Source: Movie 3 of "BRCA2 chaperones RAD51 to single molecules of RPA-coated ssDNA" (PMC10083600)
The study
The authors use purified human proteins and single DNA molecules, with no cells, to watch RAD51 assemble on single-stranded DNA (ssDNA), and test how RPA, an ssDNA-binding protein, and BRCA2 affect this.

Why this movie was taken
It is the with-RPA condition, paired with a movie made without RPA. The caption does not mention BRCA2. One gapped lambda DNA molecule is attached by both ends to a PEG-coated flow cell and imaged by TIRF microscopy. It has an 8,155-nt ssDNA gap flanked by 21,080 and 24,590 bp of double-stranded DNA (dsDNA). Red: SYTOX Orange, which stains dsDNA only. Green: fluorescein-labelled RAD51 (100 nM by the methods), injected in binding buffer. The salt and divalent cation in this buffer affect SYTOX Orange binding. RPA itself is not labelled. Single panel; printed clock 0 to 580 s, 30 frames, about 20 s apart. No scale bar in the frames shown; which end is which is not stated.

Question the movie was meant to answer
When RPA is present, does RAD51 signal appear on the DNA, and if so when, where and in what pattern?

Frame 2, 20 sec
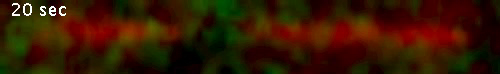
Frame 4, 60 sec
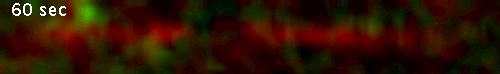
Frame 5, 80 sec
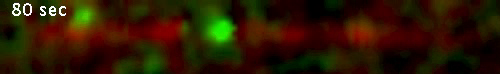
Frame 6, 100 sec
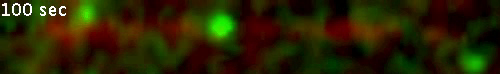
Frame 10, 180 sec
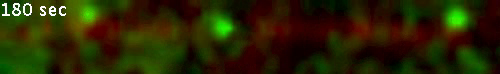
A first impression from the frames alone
RAD51 arrives in the gap at near-maximal brightness in one interval, then never grows. Frames: the gap has no distinct RAD51 at 60 s. A compact focus sits there at 80 s, about as bright as it ever becomes (the display looks near saturation at 80-100 s), and it then fades slowly without spreading. Knowledge: nucleation from a small species followed by growth should show rising intensity or lengthening. Inference: a preassembled RAD51 oligomer may have landed on ssDNA that RPA briefly exposed, and RPA on both sides then prevented extension. Growth completed within 20 s, or a surface aggregate under the gap, remain possible.

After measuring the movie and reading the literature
RAD51 spot appears whole, then only fades
In the one molecule filmed with RPA, a RAD51 spot appears in the single-stranded gap at full brightness between two consecutive frames and never grows, but two of three stray off-DNA spots also appear abruptly, the frames are too far apart to see growth, and the paper already reports that growth stops while the spot is too small to resolve.

The tests that would decide the mechanism cannot be run on this movie: imaging faster than one frame per 20-40 s, unclipped intensities, fluorophore counts, and more than one molecule. What follows rests on 1 focus in 1 molecule.

RPA holds single-stranded DNA tightly, so RAD51 must find a transient opening to start a filament. The first reader noticed that the RAD51 focus in this gap seems to arrive complete, and suggested a preassembled oligomer.

The observation stands. Gap signal is indistinguishable from background in frames 2-4 and reaches its maximum in frames 5-6, about ten times the noise (detection score). A nucleus of up to about a tenth of that brightness could be missed at 60 s. Frames 5 and 6 are clipped, as suspected, but the ring around the core is equal in both and then falls, so there is no sign of growth after arrival. The focus stays compact, inside the gap and near the DNA axis. Its fade is uneven, with a dip and recovery at frames 12-13.

The measure can see growth: without RPA, movie 2's gap signal triples between 24 and 96 s and fills the gap.

The interpretation is untested. First, 2 of 3 stray off-DNA spots (R, LR) also appear abruptly; the third, L, rises over two or three frames. Two of three (L, R) decay overall at the gap focus's rate; LR barely decays. Abrupt arrival is thus not a signature of an oligomer landing on RPA-coated DNA. Second, Fig. 2C labels consecutive movie frames 40 s apart, while the movie clock says 20 s (visual match). Which is right is unknown. Third, clipping and display scaling prevent counting molecules.

The paper already states the main behaviour: delayed, punctate, diffraction-limited foci whose growth self-terminates, with later photobleaching. It infers a dimer nucleus from an exponent of 1.5 and reserves preassembled delivery for BRCA2. One-interval arrival is visible in Fig. 2C but not discussed.

Two results go against my preferred reading. Growth measured elsewhere is slow, 38.6 nt per minute for nematode RAD-51 at fivefold higher concentration, so growing a bright focus from a dimer in 20-40 s is uncomfortable. And L rises while the gap falls over frames 6-9, so bleaching alone may not explain the fade. RAD51 also forms oligomers in solution.

My judgement: unresolved, self-limiting growth after nucleation about 60%, an oligomer or small aggregate landing about 30%, chance surface sticking about 5%. The time-label mismatch is a useful by-product for anyone reusing this movie.

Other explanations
1. A preassembled RAD51 oligomer or small aggregate lands in one step on the gap (about 30%). For: full brightness on first sight; slow growth measured elsewhere; human RAD51 exists as a range of oligomers in solution (PMC5881629); 2 of 3 stray spots also appear abruptly (R from -41 to 680, LR from 38 to 432 in one interval), so bright particles may exist in this flow cell. Against: those strays also mean abrupt arrival is not specific to RPA-coated DNA; exponent 1.5 argues that the rate-limiting species is small, though it does not bar a rare large one. The third stray, L, rose over two or three frames (50, 210, 418), though haze and the printed clock lie close by.
2. Surface aggregate beneath the gap by chance (about 5%). For: it resembles the strays. Against: placement; with three strays in the field, chance overlap is about 4% (my estimate); in the paper's trap assay, with no surface under the DNA, 18 of 18 RAD51-alone events were in the gap.
3. Growth hidden by clipping after frame 5 (under 5%). Against: ring flat, then falling.
4. A focus or display change created the spot. Very unlikely: L reads 418, 489, 466 over frames 4-6. Mean green did rise from 15 to 21 to 32, far too little to make a spot of this contrast.

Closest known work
Nearest: PMC10083600 (opened, source). Same molecule and same no-growth conclusion; it infers a dimer nucleus and does not discuss one-interval arrival. What is left as new is only that unremarked detail.
PMC7941204 (opened in part): nematode RAD-51 on RPA-ssDNA grows slowly, 38.6 nt/min at 500 nM; exponent 1.6; bleaching-step counts; cites human work in which RAD51 filaments with RPA are rare and grow very slowly. Differs in species and in having molecular counts.
PMC7615647 (opened in part): human RAD51 on gapped lambda DNA; RPA strongly suppresses spontaneous nucleation; BRCA2-RAD51 binds as a co-complex in a single step in about 80% of events. Closest to one-step delivery, but with BRCA2.
PMC5881629 (opened in part): human RAD51 oligomers in solution; no RPA landing event in the passages read.
Candelli 2014 and Hilario 2009: guessed PMC ids were not available; known only through citations.

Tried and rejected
Clipping hiding growth after arrival: rejected by the ring. DNA-specific disassembly, because the gap fell from 764 to 565 over frames 6-9 while L held 466-587: not pressed, since R and LR also drop after their first frame and L sits near text and haze; it remains a measurement against pure bleaching. Free two-dimensional fits gave runaway widths and backgrounds on clipped frames, so masked fits and apertures were used. Estimating RAD51 number by comparison with movie 2: rejected, intensity scales are not known to match.

